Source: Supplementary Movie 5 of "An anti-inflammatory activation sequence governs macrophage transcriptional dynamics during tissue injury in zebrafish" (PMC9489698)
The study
The authors use the antibiotic neomycin to kill sensory hair cells in the neuromasts (small superficial sense organs of the lateral line) of 5-day-old zebrafish larvae, and study macrophages during injury and regeneration with live imaging and single-cell RNA sequencing.

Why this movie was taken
It compares macrophage positions and movements over a large area of the trunk in two conditions. Top panel: homeostasis (no neomycin). Bottom panel: neomycin. Cyan: mpeg:GFP, the reporter used to mark macrophages. Red: she:lckmScarletI, used to mark neuromast cells. Larvae are anaesthetised and mounted in agarose. Each frame is a spinning-disk confocal maximum projection of a z-stack (given as 90 "mm", presumably 90 µm), one per minute for 2 h; the printed clock runs from 00:00 to 02:00 (h:min). According to the methods, recordings start 10 min after 300 µM neomycin is added on top of the agarose. A scale bar is drawn, but its length is not given.

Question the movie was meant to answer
Where are macrophages relative to the neuromasts, and how do they move over time with and without neomycin?

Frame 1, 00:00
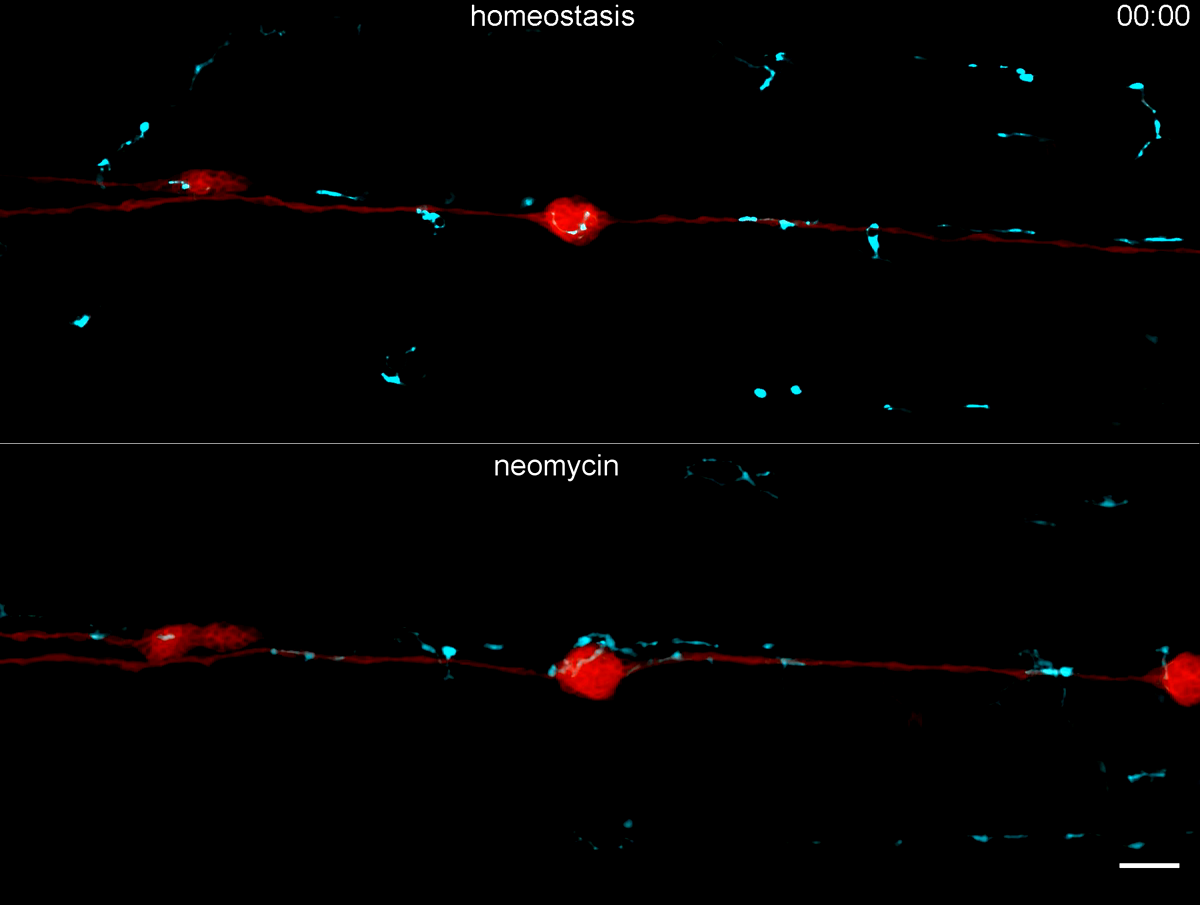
The posterior lateral line of each larva is a row of neuromasts, small skin organs in which mechanosensory hair cells detect water flow and are surrounded by support cells that can replace them. The she:lckmScarletI membrane reporter shows neuromasts as compact swellings joined by thin strands, probably interneuromast cells. mpeg:GFP marks macrophages, which survey tissue and engulf dying cells, but the reporter is not exclusive: in older larvae it also labels skin metaphocytes, which are macrophage-like but do not engulf particles (PMC7237208). Neomycin enters hair cells largely through their mechanotransduction channels and kills them within minutes to hours, so the experiment asks whether this small, local injury redirects macrophages, and from how far away.

At the start, macrophages already sit near the lateral line in both larvae. Many are stretched along the strand, probably following the horizontal myoseptum, while others lie scattered dorsally and ventrally in the trunk. Even without neomycin, macrophage signal overlaps the central neuromast, so contact alone does not signify injury. In the treated larva, macrophages cluster along the dorsal edge of the central neuromast and a thin process crosses it. Because neomycin was added about 10 minutes earlier, this could be early recruitment or a resident group; one frame cannot distinguish them, though uninjured neuromasts usually have one or two macrophages nearby (PMC7820375). Projection also hides depth, so overlap does not prove entry. Hair cells have no separate label, so their death is not directly visible.

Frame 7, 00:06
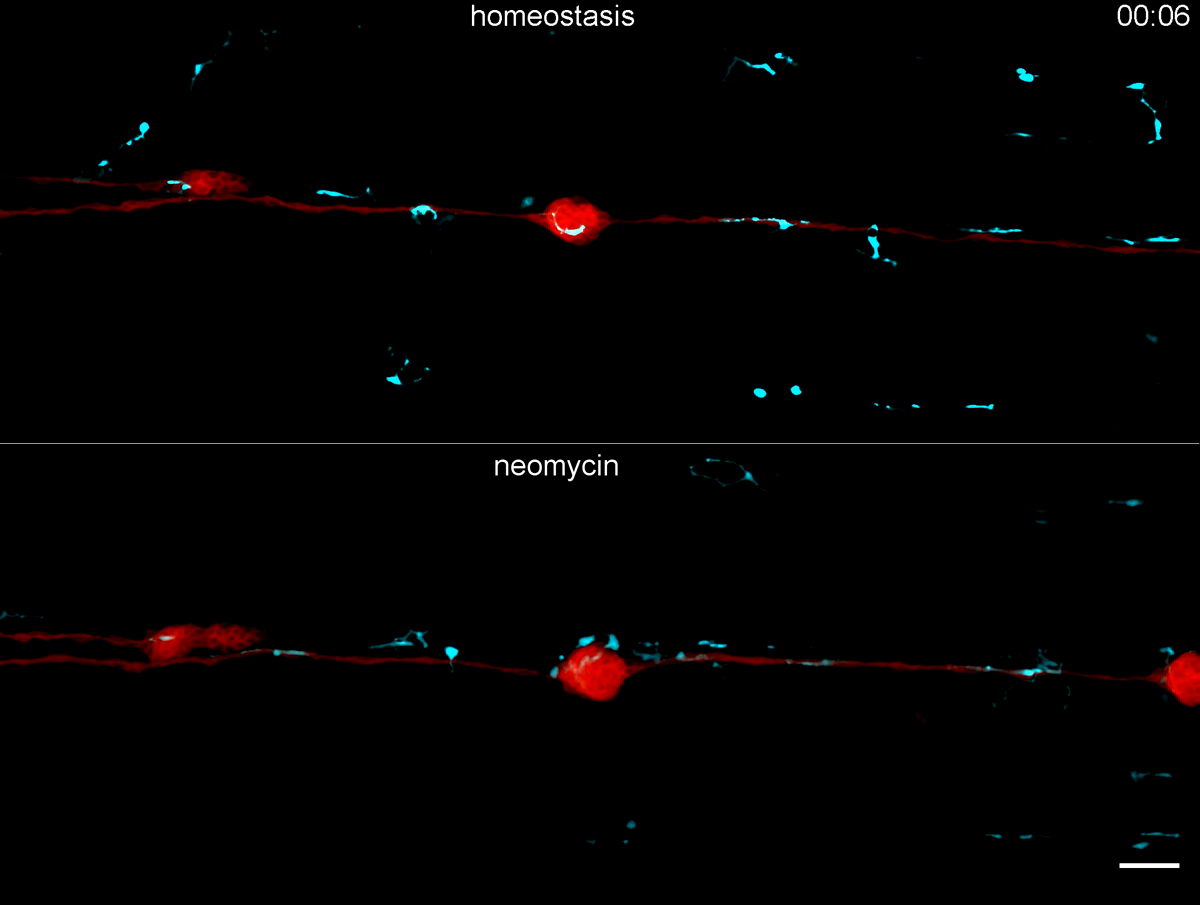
Macrophages in both larvae are mainly reshaping in place, with no clear mass movement toward the neuromasts yet. This fits surveillance, in which actin-driven processes extend and retract while most cell bodies stay put. In the untreated larva, the macrophage signal over the central neuromast smooths from an irregular shape into a crescent, so active contact does not require neomycin. A ventral macrophage shrinks and fades in place over about five minutes, leaving no visible fragments; it probably moved out of the imaged depth.

In the treated larva, the group on the dorsal edge of the central neuromast resolves into more compact pieces, and the process crossing the organ becomes less distinct. A neighbouring macrophage on the strand spreads a branch away from this neuromast, beside a rounded cell that barely moves. Hair cells may already be releasing damage signals, but these macrophages do not yet show a shared direction. The group's early presence now looks more like residence, though recruitment before recording remains possible.

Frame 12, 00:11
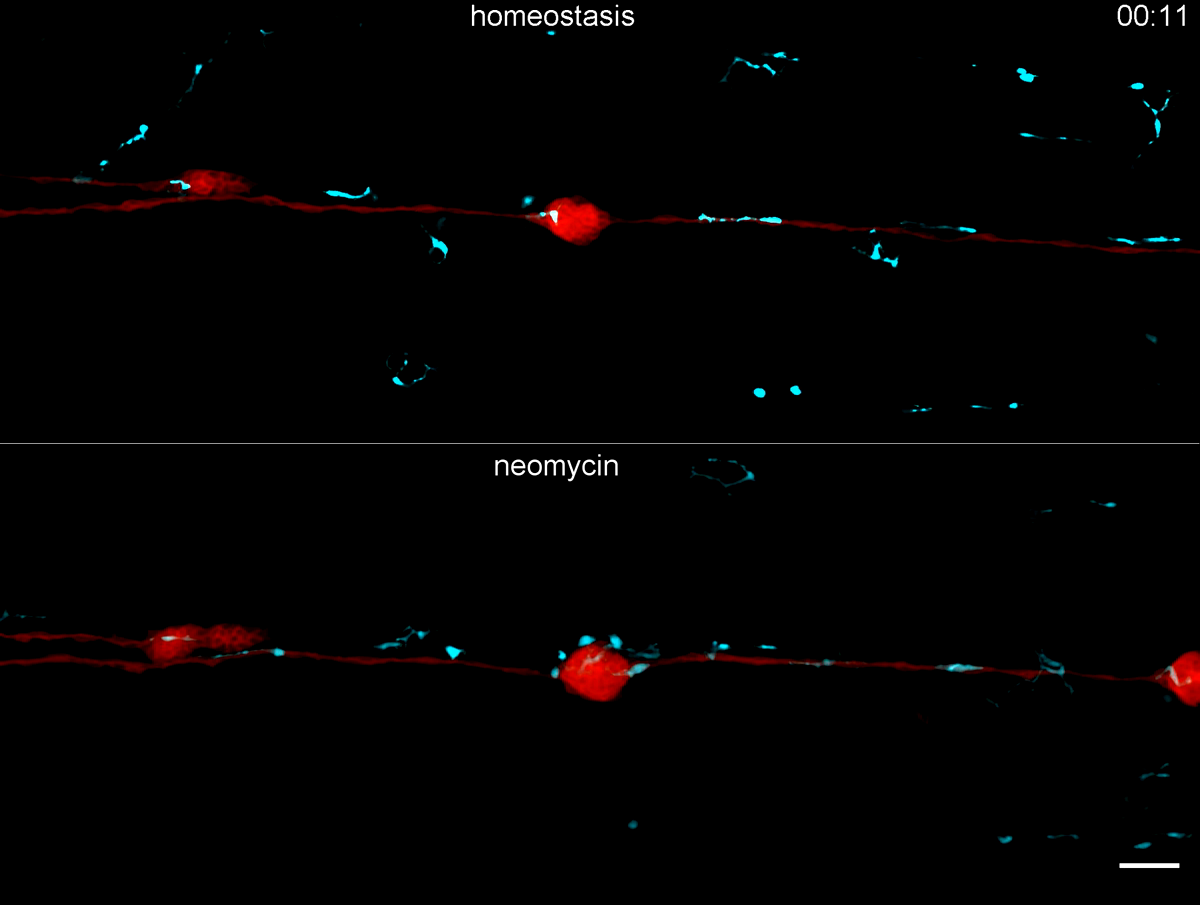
Macrophages are now changing position as well as shape, in both larvae. In the untreated larva, the macrophage over the central neuromast slides its crescent to one edge and draws up into a compact body with a tip on the strand, so it is probably leaving. A neighbour leaves the strand ventrally within about three minutes. Beyond the neuromast, one macrophage glides along the strand toward it, while a nearer one stretches its front the same way without moving its rear. Directed-looking movement therefore occurs without injury, probably as patrolling along a tissue plane.

In the treated larva, the signal crossing the central neuromast fades, but a macrophage lying on the strand beside it slides its whole body to the edge of the organ between about 00:09 and 00:11, and pieces remain around its margin. Farther along, an elongated macrophage body advances toward this neuromast, separating from a branched neighbour that stays. At the field's edge, the macrophage process that ran along the neuromast's rim now reaches across the organ. These contacts could be the first response to hair-cell damage, but similar control movements mean recruitment is not yet established.

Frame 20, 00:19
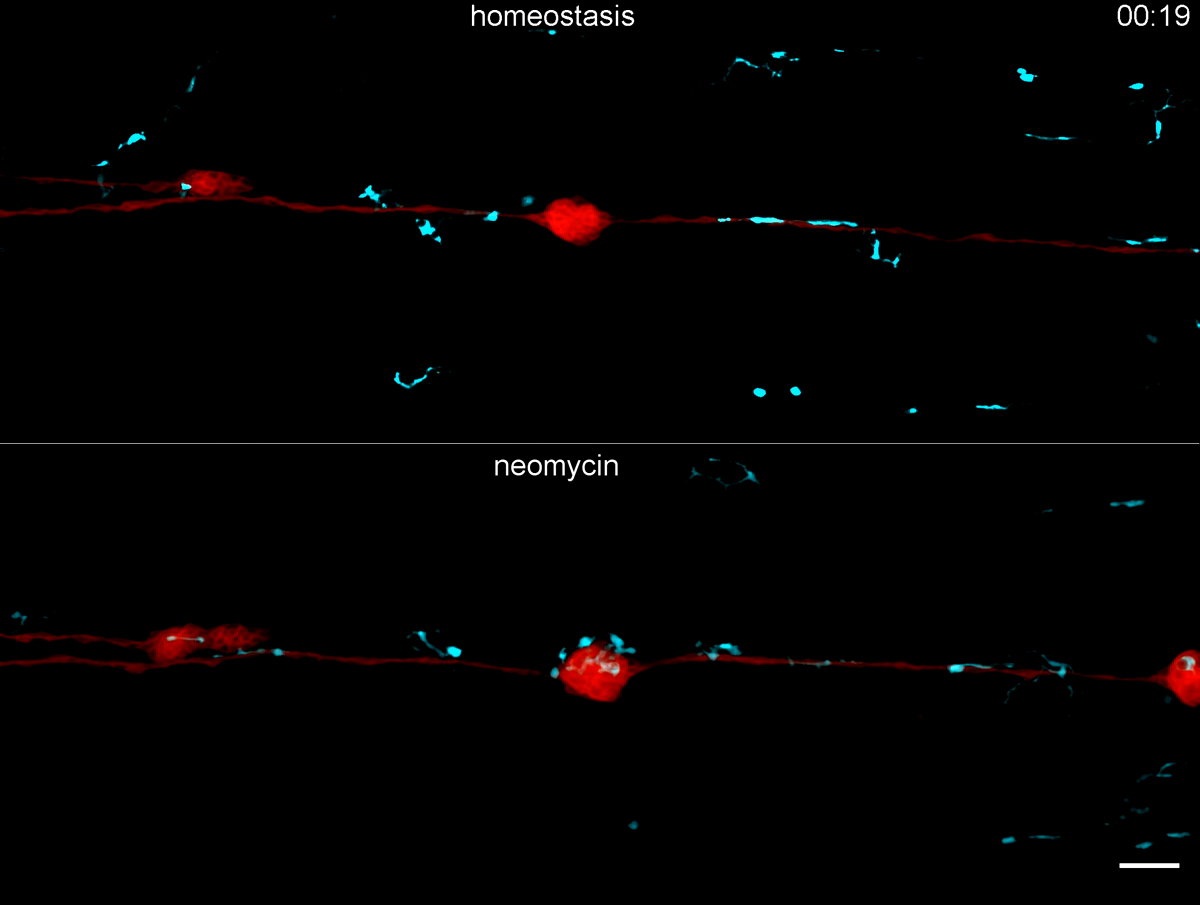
Macrophages in the treated larva are now engaging the central neuromast, while the untreated organ loses its main contact. At the margin where the strand leaves, the treated macrophage moves onto the organ within about one to three minutes, and its signal then persists as irregular branches across the dorsal half. The vacated margin suggests relocation rather than an added process. At about 29 minutes after neomycin, this is probably a search for or engulfment of dying hair cells, but the projection cannot prove entry and no engulfed material is visible. The neuromast at the field's edge also keeps macrophage contact, which changes from a thin process to a thick hook that is closing around a dark space.

The response still looks local. A branched macrophage on the paired-neuromast side shifts slightly toward the central organ. On the other side, the elongated macrophage that seemed to advance has stalled and sends a process back toward the edge neuromast, while its branched neighbour and distant cells stay put.

In the untreated larva, the macrophage stretches off the neuromast along the strand and then compacts beyond it, confirming its departure. Another still glides toward that organ, so patrolling continues without injury.

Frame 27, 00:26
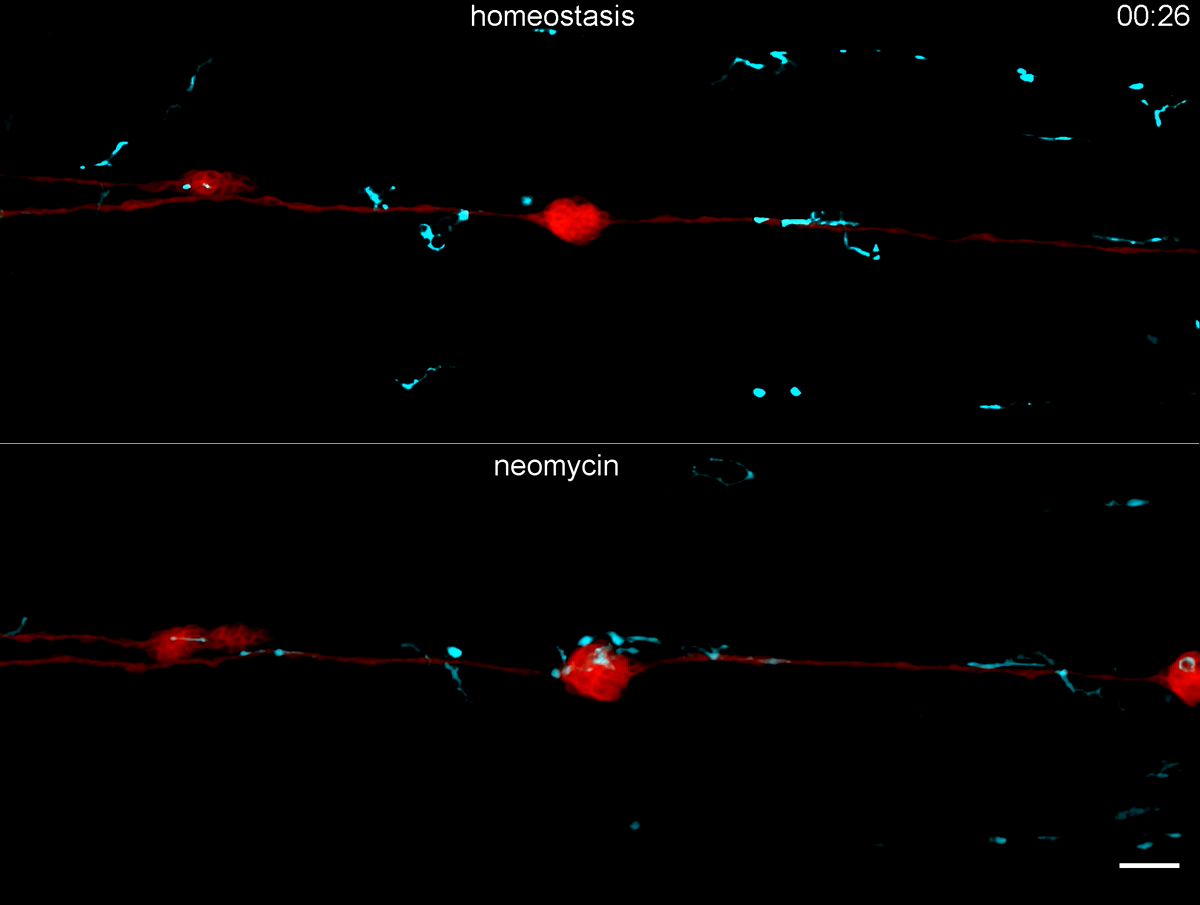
Macrophages already touching the treated neuromasts are now probably engulfing material, and others along the strand begin to turn toward them. In the edge neuromast, the hooked mpeg:GFP signal closes into a ring around a dark centre by about 00:22 and stays closed, as expected when cytoplasmic GFP surrounds a phagocytic cup or internalised vacuole. A dying hair cell is the likely cargo, about 32 minutes after neomycin; in other neomycin-treated larvae, macrophages contain hair-cell debris by 20 minutes (PMC7820375). The cargo is unlabelled here, however, and an untreated macrophage lying off the neuromasts shows a similar ring, so the shape alone does not identify it. Over the central neuromast, scattered branches gather into a denser dorsal patch.

On the strand, the elongated macrophage draws its rear up behind its long process, reversing toward the edge neuromast, and its branched neighbour shifts ventrally off the strand. A small macrophage moves along the strand toward the central organ. On the paired-neuromast side, another crosses the strand ventrally beside its rounded neighbour. These first shared directions suggest that recruitment is starting.

Without neomycin, the departed macrophage continues away. The one gliding toward the central neuromast stops beside a neighbour, whose front pulls back. A second small spot appears over the other neuromast, so contact persists without injury.

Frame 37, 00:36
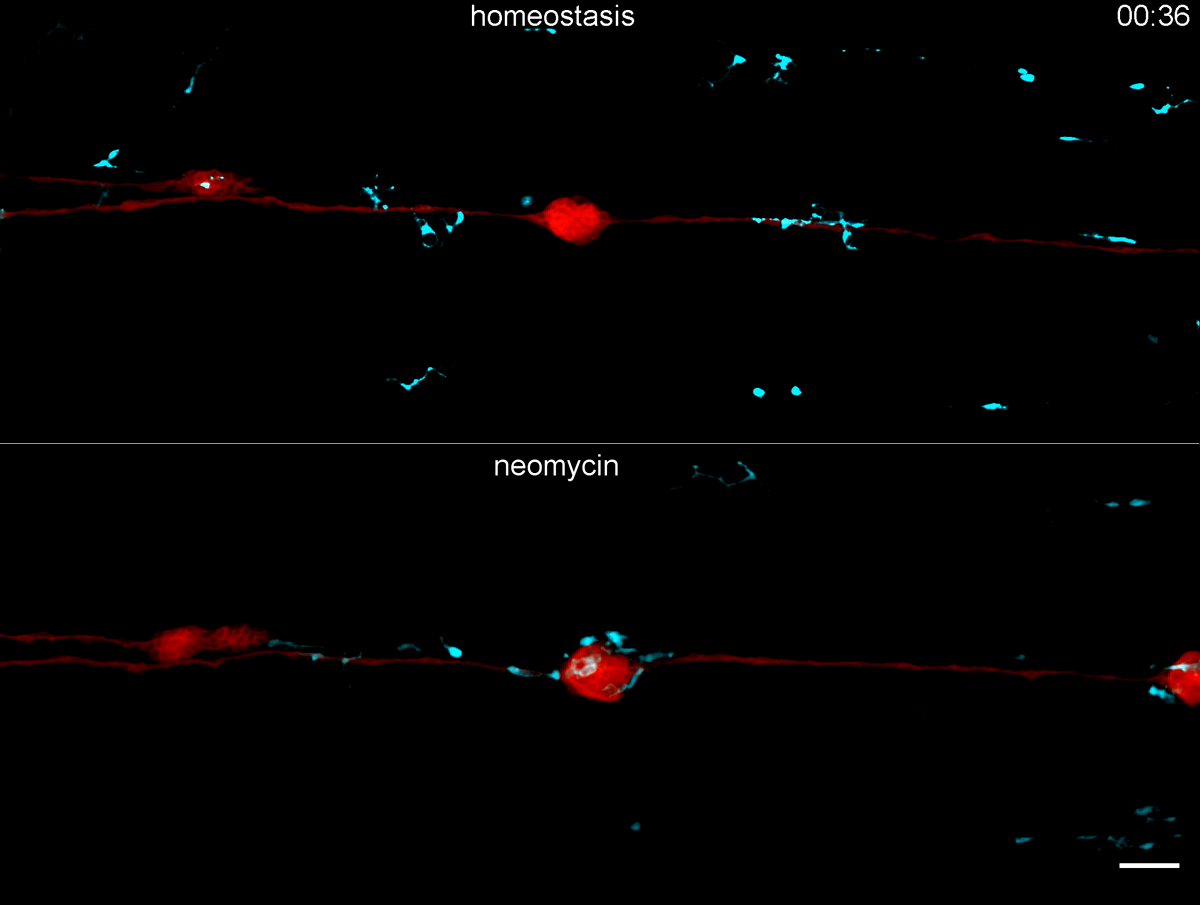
Macrophages in the treated larva are now converging on two damaged neuromasts, the clearest sign yet of recruitment. Both cells on the strand near the edge neuromast head for it: the elongated one glides along the strand and lies across the organ by about 00:33, having covered roughly three neuromast widths in nine minutes, while the branched one takes a ventral route and reaches its margin by 00:36.

The central neuromast draws macrophages from both sides. The one that crossed the strand beside its rounded neighbour travels ventrally, regains the strand by about 00:34 and nears the organ. On the other side, at least two cells close in along the strand, one from more than two neuromast widths away, and a process wraps the ventral margin, where a small ring begins to form. Near the paired neuromast, two cells on the strand shift about one neuromast width toward the central organ, while the paired neuromast itself loses its macrophage process. Over the central organ the dorsal patch becomes a ring, again suggesting engulfment. Attractants from dying cells probably guide this, though their identity is not shown. Distant dorsal cells stay put, so recruitment follows the lateral line.

Untreated macrophages mostly reshape in place, leaving the central neuromast free.

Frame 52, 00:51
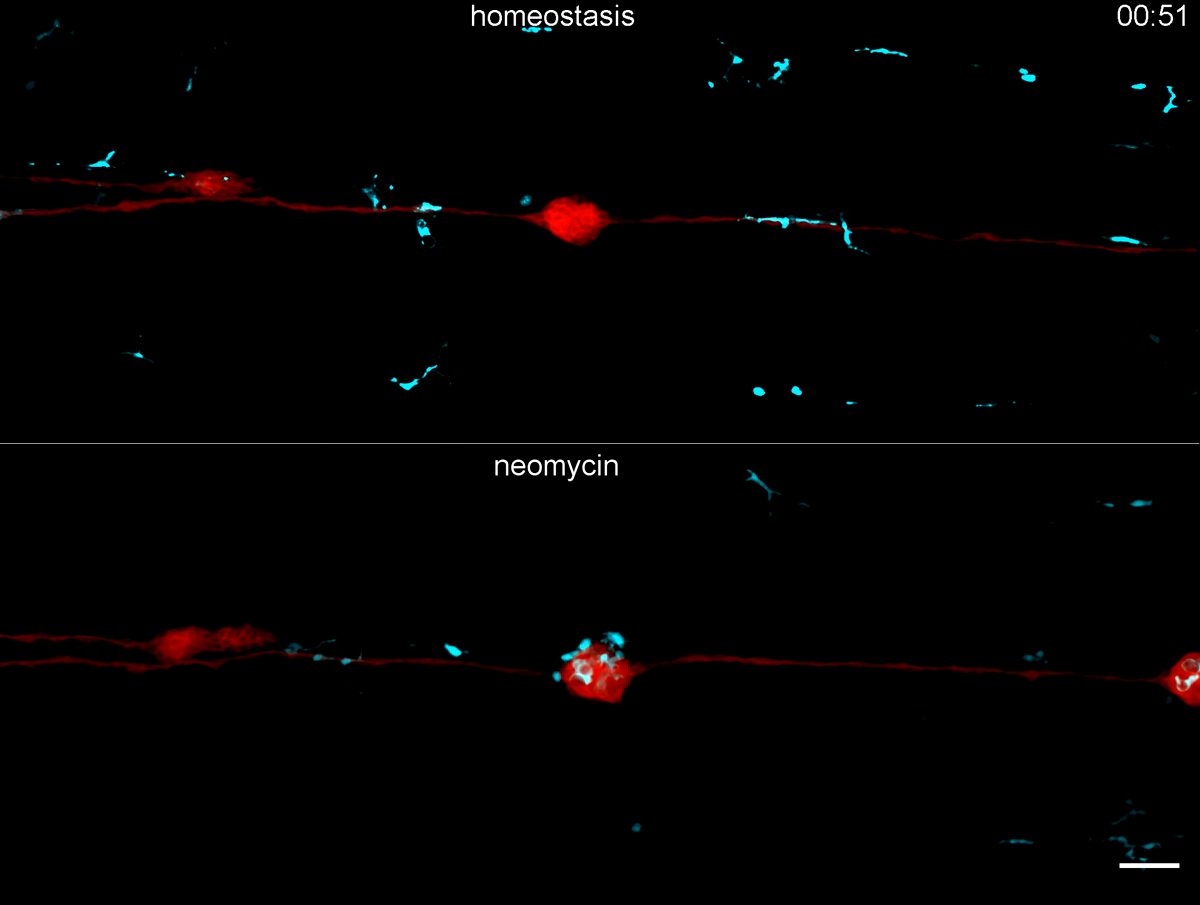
Macrophages recruited to the two damaged neuromasts have now moved from their margins onto the organs, so the response is shifting from approach to probable clearance. At the edge neuromast, the ventral macrophage leaves the margin by about 00:41, and from about 00:46 mpeg:GFP forms paired rings around dark centres over the organ. At the central neuromast, signal withdraws from the strand on both sides as the arriving cells climb on. The cell from the edge side holds a small ring near the ventral margin from about 00:38, and where the cell from the paired side came aboard, a larger ring opens around 00:45. The signal over the organ spreads from the dorsal half into the ventral half, where it more than doubles. Several phagosomes forming together would explain this, about an hour after neomycin, though the cargo remains unlabelled.

Recruitment is selective. The rounded neighbour extends and retracts a process but stays on the strand, and a process reaching out from the central organ around 00:44–00:46 is withdrawn. A distant dorsal macrophage reorients its branches without travelling toward the organ, perhaps because damage cues are too weak there.

Untreated macrophages keep reshaping, and some shift along the strand, but the central neuromast stays free of them, so motility alone does not produce this accumulation.

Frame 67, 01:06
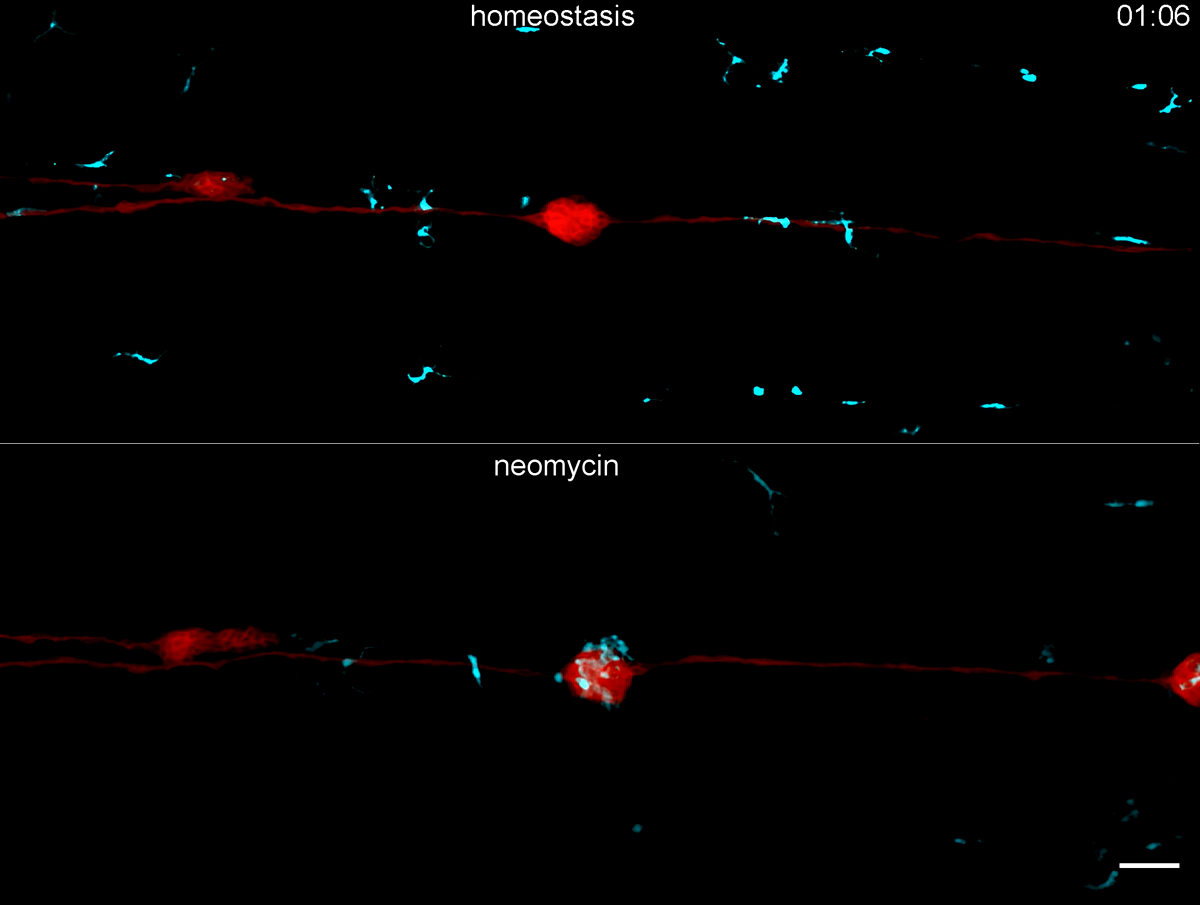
Macrophages remain on the treated neuromasts and are probably processing what they engulfed, about 76 minutes after neomycin. At the central organ, the compact dorsal bodies loosen from about 01:01 into a dimmer mpeg:GFP patch pitted with small dark spaces, as expected of cytoplasm crowded with vacuoles, while branched signal now fills the ventral half and reaches past its margin. Overlapping thin processes could look similar. At the edge neuromast, the paired rings keep their dark centres although one dims and the other flattens. Persistence in the same places for about 20 minutes fits internalised vacuoles better than passing folds. The she:lckmScarletI-marked organs keep their outlines, suggesting that clearance spares much of the surrounding tissue.

The rounded neighbour extends a process toward the central neuromast by 00:54, then slowly shifts its body about a third of a neuromast width that way, ending elongated across the strand. A distant dorsal macrophage extends a ventral process but does not travel, so recruitment remains mostly local.

Untreated macrophages reshape and shift ventrally in the trunk, yet their central neuromast remains unoccupied.

